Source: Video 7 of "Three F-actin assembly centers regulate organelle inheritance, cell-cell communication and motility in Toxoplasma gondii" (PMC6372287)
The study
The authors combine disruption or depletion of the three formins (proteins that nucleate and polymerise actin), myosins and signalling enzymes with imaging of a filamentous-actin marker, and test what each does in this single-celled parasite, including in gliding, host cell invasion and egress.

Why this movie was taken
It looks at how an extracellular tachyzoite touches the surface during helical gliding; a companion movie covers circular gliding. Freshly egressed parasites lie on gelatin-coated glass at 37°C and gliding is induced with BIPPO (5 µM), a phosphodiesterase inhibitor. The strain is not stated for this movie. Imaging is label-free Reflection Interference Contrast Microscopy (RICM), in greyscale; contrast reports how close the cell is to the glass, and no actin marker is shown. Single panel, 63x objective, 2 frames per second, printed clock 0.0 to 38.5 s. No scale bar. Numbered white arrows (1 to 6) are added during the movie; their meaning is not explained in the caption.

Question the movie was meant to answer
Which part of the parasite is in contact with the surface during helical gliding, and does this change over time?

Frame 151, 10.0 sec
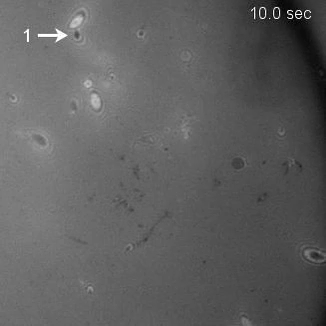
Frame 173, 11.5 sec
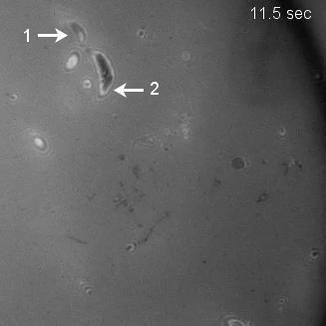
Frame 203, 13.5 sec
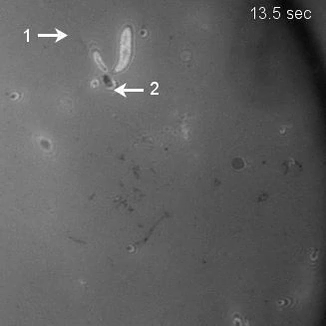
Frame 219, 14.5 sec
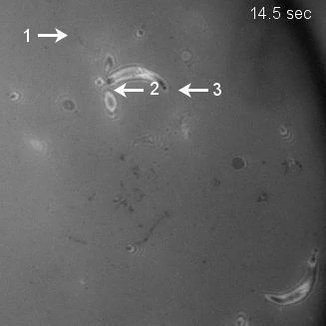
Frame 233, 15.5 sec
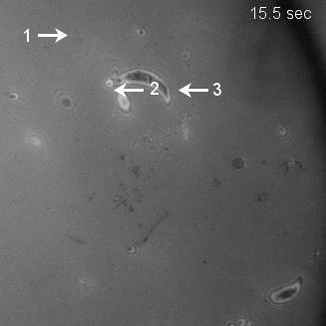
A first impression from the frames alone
The rear-only hold is a branch point: one cell re-lands repeatedly while others stall or fade there. Seen: the left-edge cell shrinks to a spot by 7.5 s, and a small fringed spot stays at that place until about 31 s with no clear new footprint. The lower-right cell reaches a spot by 17.5 s, and a small ring remains there to the end. The lower crescent's spot forms by about 8 s and fades over several seconds without a new landing. Meanwhile the followed cell makes several landings. The notes follow the successful cycle but do not compare outcomes. Inference: re-engaging the front may be the limiting step, with stalled cells standing on or twirling about the posterior. Variable apical secretion, adhesin release at the rear or local gelatin are candidate causes. A leftover deposit could replace the cell at a spot.

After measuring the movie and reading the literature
Gliding parasites can stall on their tails
After one forward step a Toxoplasma parasite is left touching the glass at one small spot, probably its tail; in 6 of 10 such moments in this movie a new landing followed within about 4 seconds, but two spots stayed put for over 20 seconds, one faded without a new landing, and one was cut off by the end of the movie.

Three tests that the mechanism needs cannot be run here: a side view of the spots, a longer movie, and reporters of secretion or adhesin release. What follows concerns contact patterns in four cells.

A helically gliding tachyzoite touches down with its tip, lies flat, passes over that contact and ends on a small spot. The source paper reports this cycle and shows it in Fig 7J. The first reader asked how the spot phase ends.

I counted ten such holds in four cells. Six led to a new landing (five in the followed cell, one in the lower-right cell). Two gave none for over 20 s: the left cell from 8 to about 36 s, and the lower-right cell from 18 s to the end. The crescent's spot vanished after about 5 s, leaving a dark dot without fringes. One was cut off by the movie's end. The followed cell was selected by the authors; outside it only one of four holds re-landed, so no rate follows.

Are the lasting spots cells? In two of three long-lived spots, one-sided fringes turn slowly, by about 100 and 280 degrees, and the second then lifts off; an inert disc stays still. I infer tilted bodies. The third, the lower-right ring, keeps a fixed direction, so a deposit is a serious rival there. Slow turning in opposite senses looks like swaying, not twirling, though fast spinning could be aliased.

One correction to the first reader: the lower-right cell had itself just re-landed, with its tip down by 11.5 s and its rear released near 15 s. If the later ring is that cell, outcomes differ between steps of one cell. That rests on one of four cells.

Is the front the limiting step? New tip contact came before rear loss in five of six re-landings. In the sixth, 3>4, the rear spot faded before the tip appeared, at a crowded site where continuity is uncertain. This order fits the paper's description. It does not show cause: the lower-right cell waited 2.5 s with both ends attached, and its stretched thread suggests slow rear release as readily. Secretion, shedding and local gelatin are untested.

Rear-stuck failure is known in ROM4-depleted Toxoplasma, the nearest paper opened, and in TRAP-cleavage mutant sporozoites; failure to form a second adhesion site is known in sporozoites. The source scores twirling and immobile parasites but I found no hold outcomes. Pavlou 2020 was not read. Video 6 shows circular gliding and is no test. The observation is real; its novelty is a modest new case of a known kind.

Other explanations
1) Shed deposit left behind: about 10% for the left spot (turning fringes against), about 35% for the lower-right ring: its fixed fringe direction over 20 s (R 0.98) is as still as the inert disc. Against: it keeps a fringed halo, unlike the crescent's residue and the same cell's own earlier residue at (315,258).
2) Active upright twirling: about 15%. Turning is slow (about 10 deg/s or less), partial, in opposite senses in the 2 turning spots, absent in the third; looks like swaying or flow. Fast spin could be aliased at 2 frames per s.
3) Passive, tethered or unfit cells: about 40% as the cause of stalls; compatible with pinning. For: thread behind the lower-right cell, trail pulled out by the trail spot. Against: the lower-right cell had re-landed seconds earlier.
4) Focus or illumination: rejected for the crescent at 13 s (disc contrast steady); contributes after 33 s.
5) Selection: the followed cell was chosen by the authors and gives 5 of the 6 re-landings; outside it only 1 of 4 holds re-landed. No rate can be drawn.
6) Left cell swam away and another body replaced it: not excluded after 32 s.

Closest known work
NEAREST OPENED: PMC2858701 (passages), Toxoplasma ROM4 knockdown: parasites stay stuck by the posterior end, twirl, cannot break attachment; twirling is a known pattern in gliding tachyzoites. Same: rear-stuck failure to advance. Differs: mutant, no contact imaging, no stall after a witnessed landing.
PMC3406075 (passages), Plasmodium TRAP cleavage mutants: move one length, stick at the posterior end, disengage, stick again. Closest in logic; other species, mutant.
PMC12583564 (passages): sporozoite waving and patch gliding; RICM shows failure to form a second adhesion site. Other species.
PMC9839348 (passages): summarises RICM of helical gliding, contact shrinking to a posterior spot, then typically a new apical site; no stall in passages read. It cites Pavlou 2020, the closest Toxoplasma RICM study, which my searches did not find and I did not read.
PMC11631758 (passages): upright twirling, posterior on substrate. PMC5242020 (passages): attachment mutants; nothing on rear holds found.
LEFT AS NEW: in RH cells by RICM, outcome counts and times of rear holds after witnessed landings, and one cell that re-landed and then stalled.

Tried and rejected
Energy-peak tracking of fringe direction was noisy even on the control ring and showed no clean rotation; replaced by a dark-core-to-bright vector, steady on the inert disc but without usable signal on the weak control ring. First trail-spot coordinate wrong, corrected. Automatic contact detection at the arrow sites failed, and the first event crops missed the rear sites of the followed cell; redone in a check. Spots at (281,130) and (141,33) fluctuate too, but their origin precedes the movie, so they are not counted. Going against my reading: the lower-right ring's fixed direction, event 3>4, and the 2.5 s double-anchored delay.

